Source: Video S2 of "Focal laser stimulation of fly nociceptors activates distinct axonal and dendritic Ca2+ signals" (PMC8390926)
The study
The authors use a tightly focused 405-nm laser as a local noxious stimulus in living, unanaesthetised Drosophila larvae (68-72 h after egg laying), and study class IV dendritic arborization neurons, branched cells under the cuticle that sense harmful stimuli.

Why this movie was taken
It is part of the basic description of the laser stimulus. Class IV neurons express the calcium sensor GCaMP6f (ppk-Gal4 driving UAS-GCaMP6f; green, brighter when calcium rises). For imaging, larvae are gently held in a PDMS device on a spinning disk confocal microscope, at 8-10 frames per second. The text describes a 0.1 s pulse at 80% power; the caption does not repeat the setting. Single panel. The printed clock runs from -12 to 25 s, with zero presumably the pulse. The white dot in the first frame probably marks the laser target, but this is not stated. Scale bar 50 µm.

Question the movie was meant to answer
Does the larva, or the calcium signal in its class IV neurons, change after the laser pulse, and if so how, when and where?

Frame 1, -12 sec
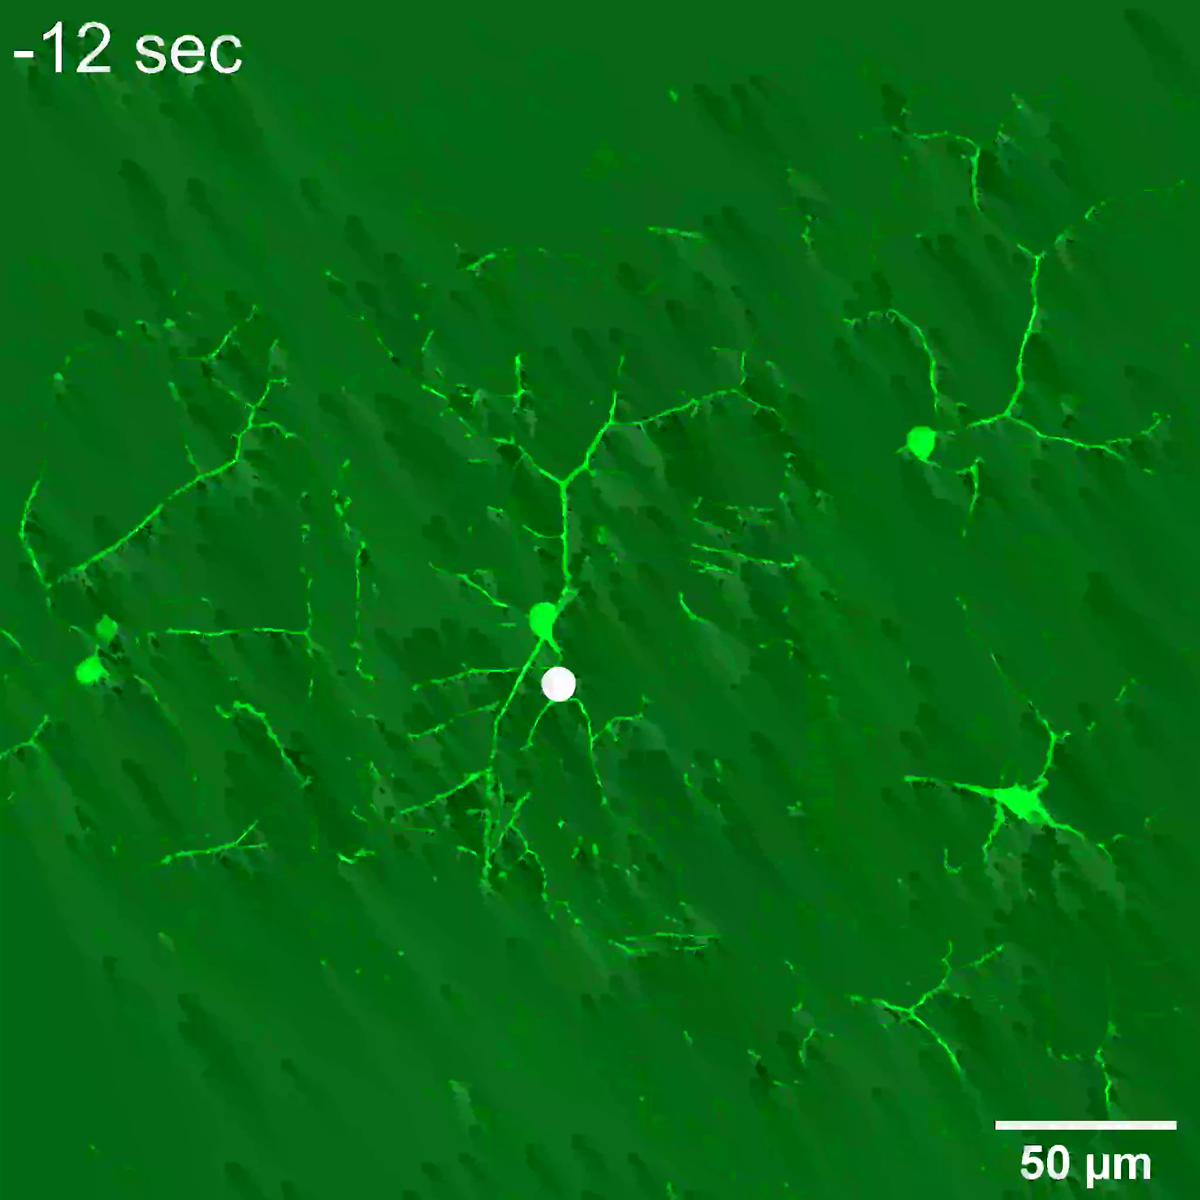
Class IV da neurons lie between the larva's epidermis and muscle, their dendrites spread beneath the cuticle as a nearly two-dimensional sensory net. In other work, neighbouring class IV neurons tile the body wall with little overlap. Harmful heat, touch or short-wavelength light opens cation channels in their membranes, and the resulting depolarization lets in calcium through voltage-gated channels. Axons then carry spikes to the ventral nerve cord, where circuits drive escape movements such as rolling.

Here, several ppk-positive cell bodies are in view. The central neuron sends branching dendrites out from both sides of its soma, while a close pair of somata and two more separated cells lie around it. The dendrites look broken, but this first frame is poorly encoded, so the gaps say little about the arbor. The presumed laser target sits over this neuron's proximal dendrites, about 20 µm from its soma, so the pulse should test whether a local insult excites the whole cell, its neighbours, or the animal's muscles.

Twelve seconds before the presumed pulse, GCaMP6f already outlines somata and main branches. This is probably resting fluorescence: cell-to-cell differences may reflect expression or focus as much as calcium, so one frame cannot establish whether any neuron is active.

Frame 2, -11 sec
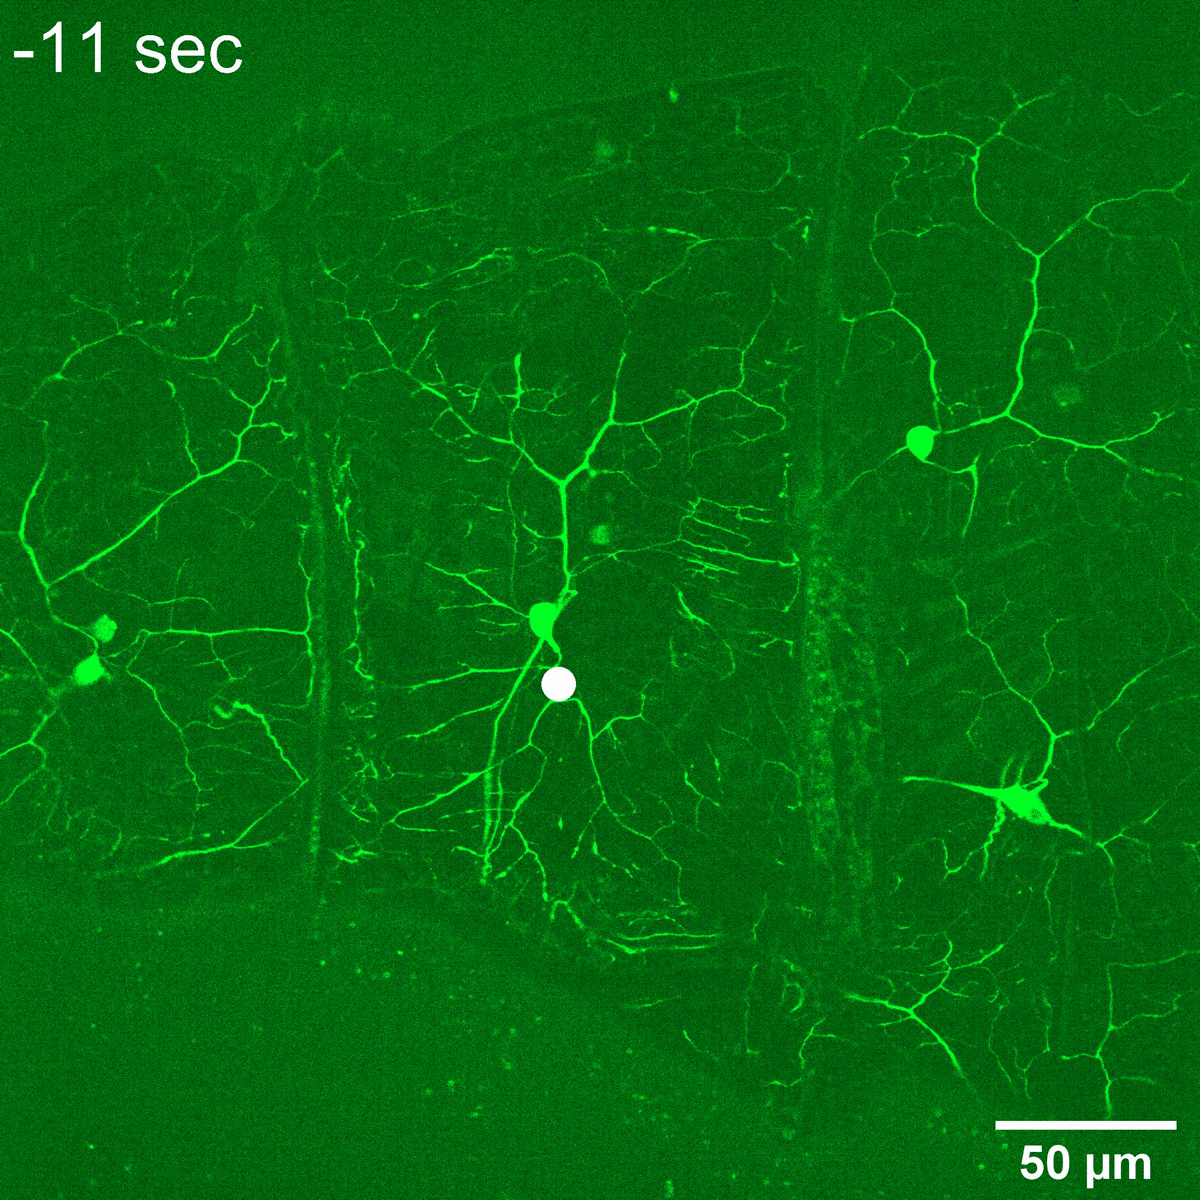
The neurons remain at rest and the larva is holding still: the somata and main branches keep their positions, and no cell shows a convincing GCaMP6f rise. This is the baseline against which a response to the pulse can be judged.

The central neuron's fine dendrites can now be followed, and they fill much of one compartment between two faint transverse bands, probably segment borders or body-wall folds. Neighbouring arbors approach these bands from the other side with little obvious overlap, which fits tiling and means the presumed target lies within essentially one cell's receptive field. One of the processes running together away from the soma, beyond the target, may be the axon, lost where it leaves focus.

The newly visible twigs come from a better encoded image, so they are neither growth nor calcium entry.

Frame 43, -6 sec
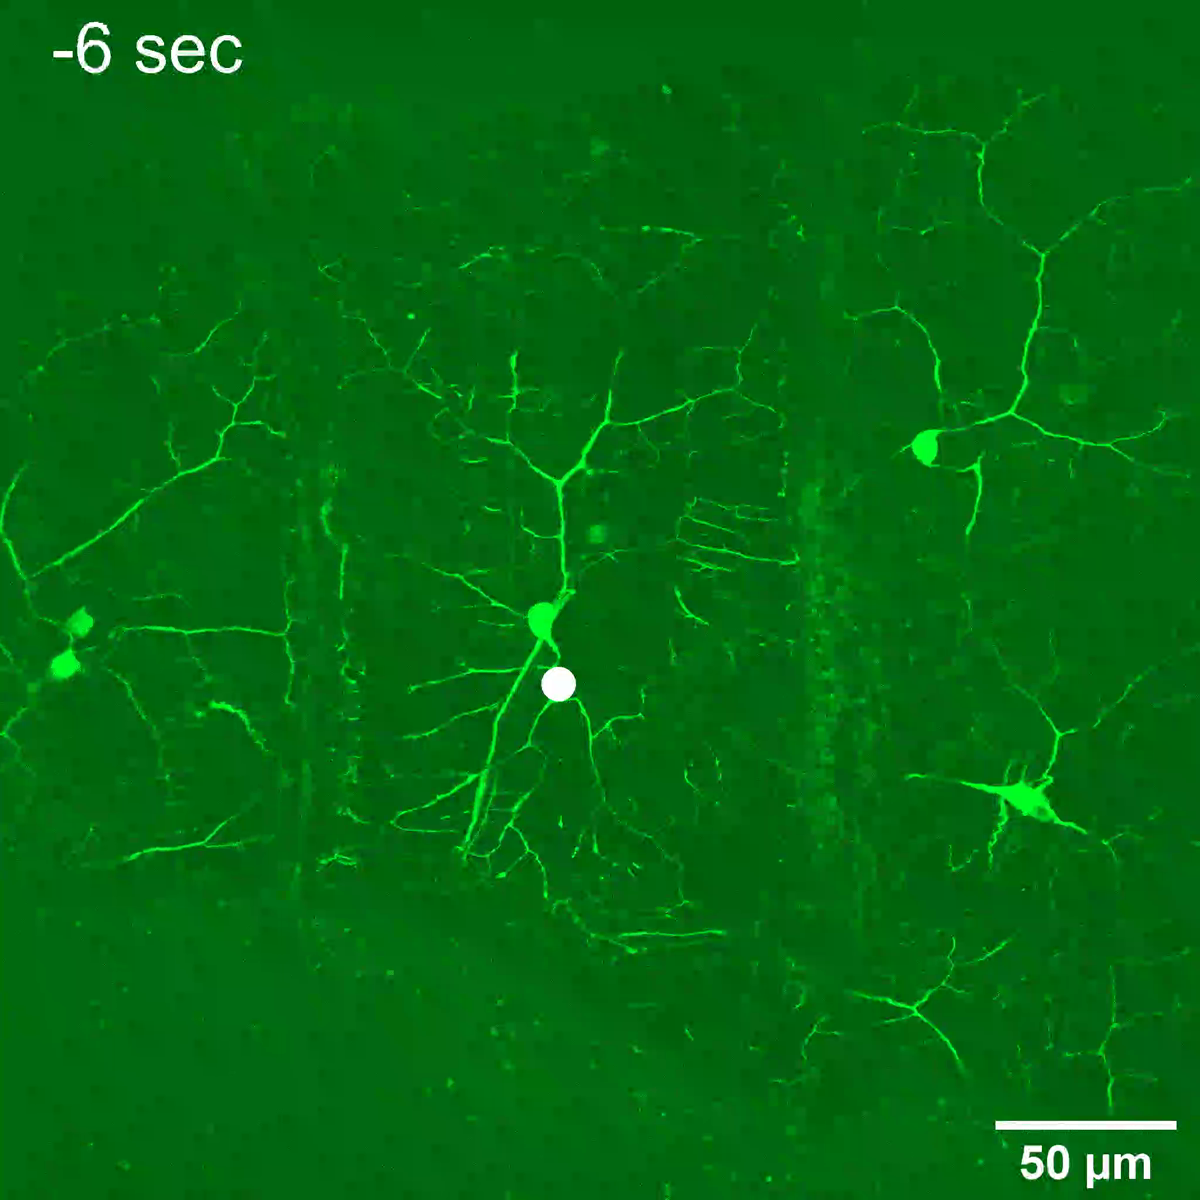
The larva makes a small spontaneous movement before the presumed pulse, as expected of an unanaesthetised animal held only gently. Between about -11 and -9 s, the close pair of somata, their dendrites and the adjacent band shift about 7 µm away from the central neuron, then largely stay there, while the central soma barely moves. The body wall between them is therefore stretched by roughly 5%, probably because muscle contracts or tone changes beyond that pair. The far end of the central neuron's process bundle also swings a few micrometres toward them, so deeper tissue may be tugging on it.

No soma or main branch shows a convincing GCaMP6f rise, so this mild strain does not visibly excite the class IV cells. Many fine dendrites have faded, but compression and slight defocus explain this better than retraction or falling calcium. The baseline is thus quiet in calcium but not motionless: a response to the pulse must exceed this slow, local shift.

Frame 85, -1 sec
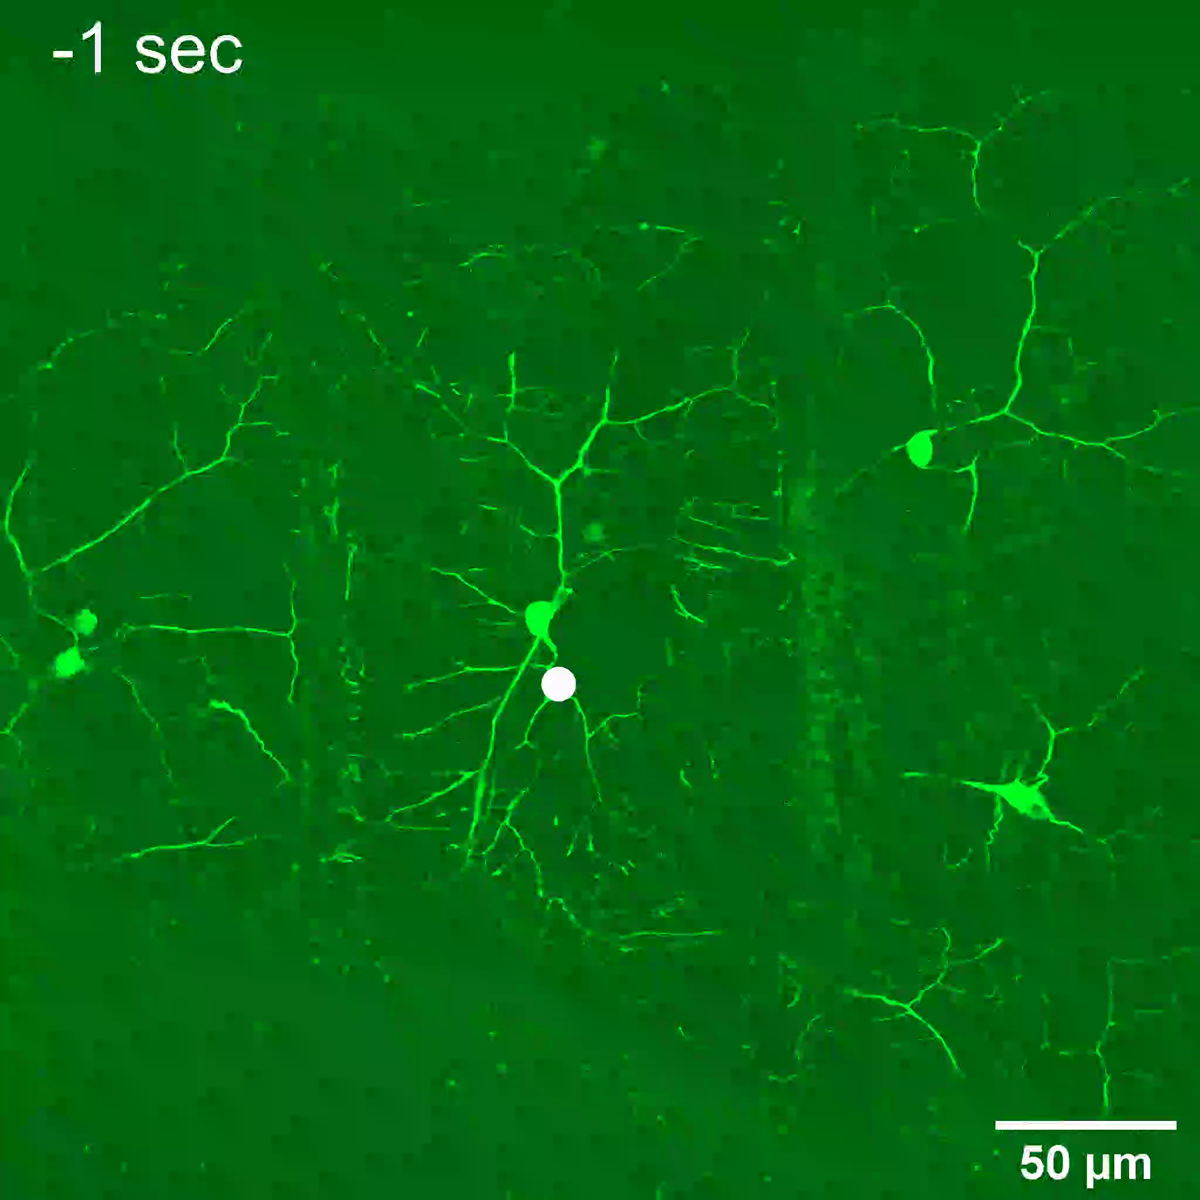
The larva's body wall partly relaxes after the earlier stretch, and the class IV neurons stay at rest just before the presumed pulse. Since -6 s the close pair of somata has drifted about 1 µm toward the central neuron, while the central soma and the two neurons on its far side have moved about 1 µm the opposite way. The tissue between the pair and the central cell has therefore shortened by roughly 2%, recovering perhaps a third of the stretch. The change is gradual, which suits a slow shift in muscle tone or elastic recoil in a held animal better than a crawling or escape contraction.

No soma or main branch shows a convincing GCaMP6f rise, so neither the stretch nor its partial release visibly excites these cells. Fine twigs continue to fade and reappear with focus and compression, so they cannot report dendritic calcium reliably. The baseline ends with only micrometre-scale drift and no visible calcium response.

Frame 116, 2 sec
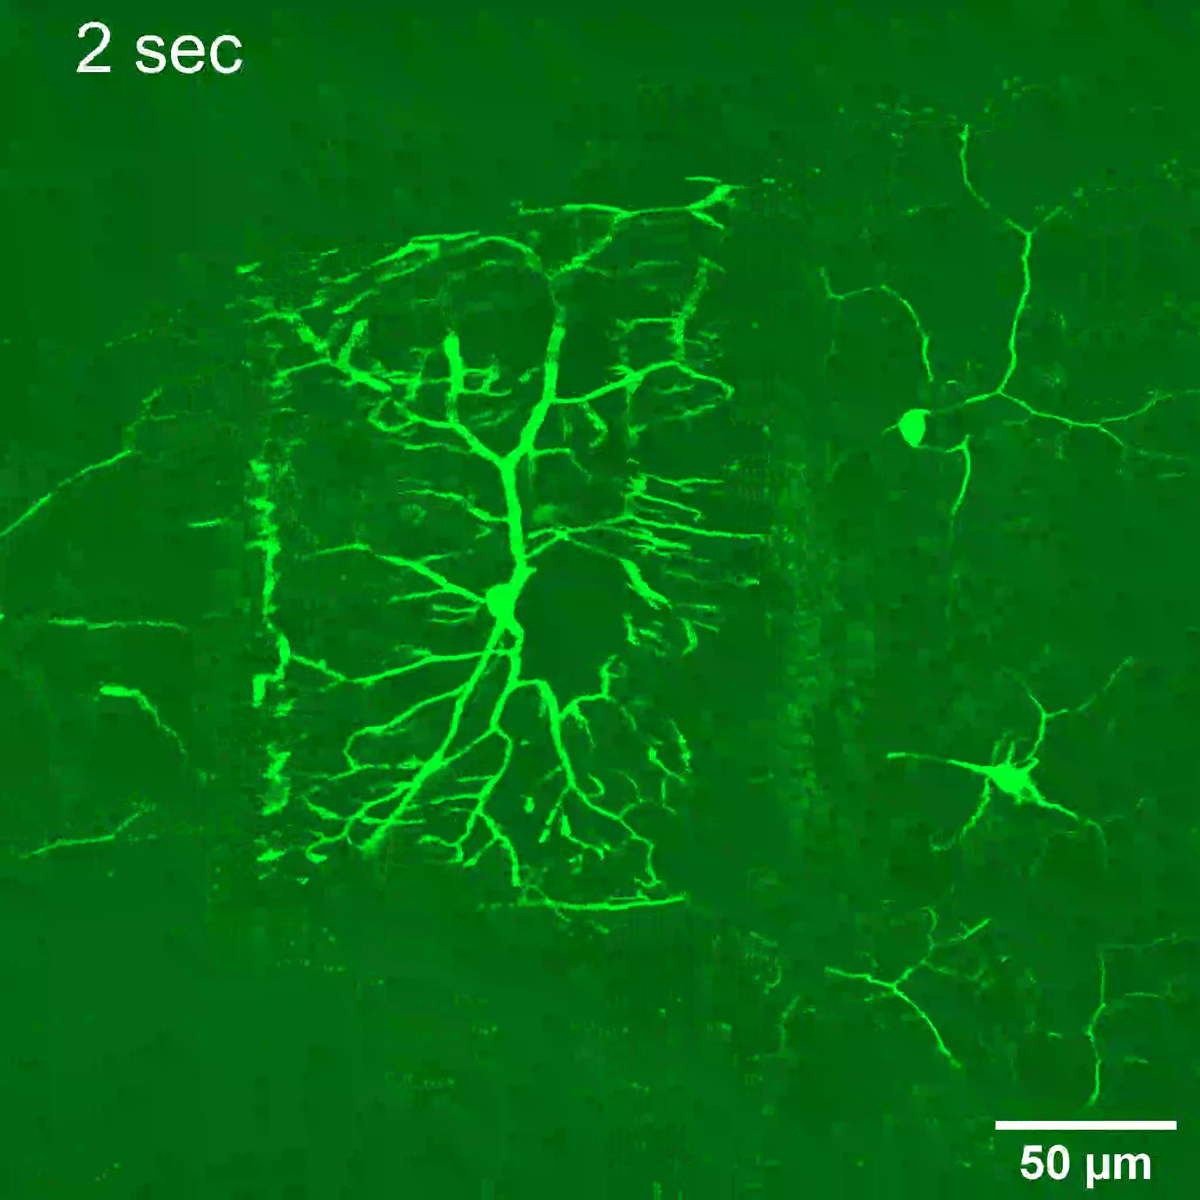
The pulse excites the targeted neuron almost at once, and the larva's body wall moves nearly as fast. One frame flooded with light marks the pulse, about 0.4 s after the clock reaches zero. In the next frame, roughly 0.1 s later, GCaMP6f is already about 40% brighter across the central arbor, while the close pair has moved only about 1 µm. By about 0.4 s after the flash the arbor signal has more than doubled, with proximal trunks and fine peripheral twigs lit together. Neighbours on both sides stay near baseline, so general illumination cannot explain the rise, and the active arbor outlines one cell's territory. Calcium diffusion alone is too slow for this; depolarization probably spread and opened voltage-gated channels. In other work, heating a class IV soma also raises dendritic calcium simultaneously near and far, through L-type channels (PMC4786431). The thicker branches at 2 s are mostly movement smearing an already saturated display, not swelling.

The body wall first shortens: the close pair moves about 11 µm toward the central neuron within half a second of the flash, then reverses and is pulled out of view by about 1.5 s. This far exceeds baseline drift and suggests muscle contraction, probably through nociceptive circuits, although a start within about 0.25 s leaves direct light or heat effects possible. Calcium is clear before the movement is large, but the flash hides both onsets, so their exact order is open.

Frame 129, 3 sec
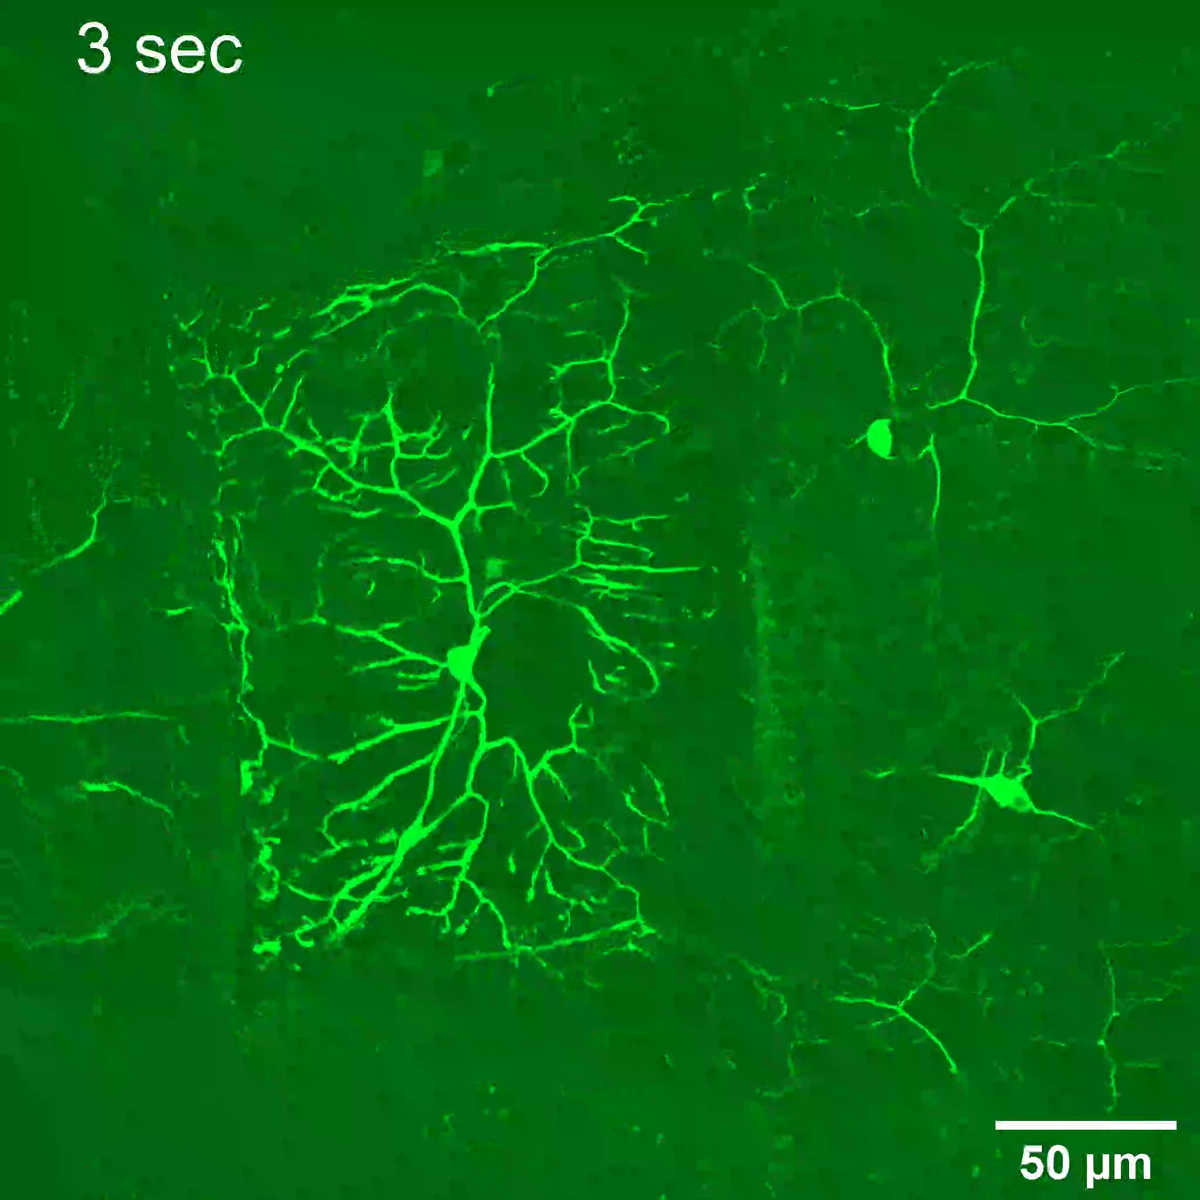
The larva is still moving, but more slowly, while calcium stays high throughout the targeted neuron. Its soma travels about 19 µm, most of it early in this second. It carries the arbor with it and turns the main trunk by roughly 5°, while the two neurons across the far band move only about 4-10 µm. The body wall is therefore sheared and slightly stretched between them, which suits uneven muscle contraction or recoil under restraint better than drift of the whole animal. The close pair stays out of view.

The GCaMP6f-filled trunks look much thinner because the tissue has slowed and no longer smears them. Fine twigs remain lit across the arbor, and once movement slows its signal holds steady, at the level it had about 1 s after the pulse when the tissue was similarly slow. Calcium is therefore on a plateau here, maintained by continued entry or by slow clearance, rather than visibly recovering. Neighbouring somata show no clear rise even as their tissue is dragged, so this strain alone does not visibly excite them.

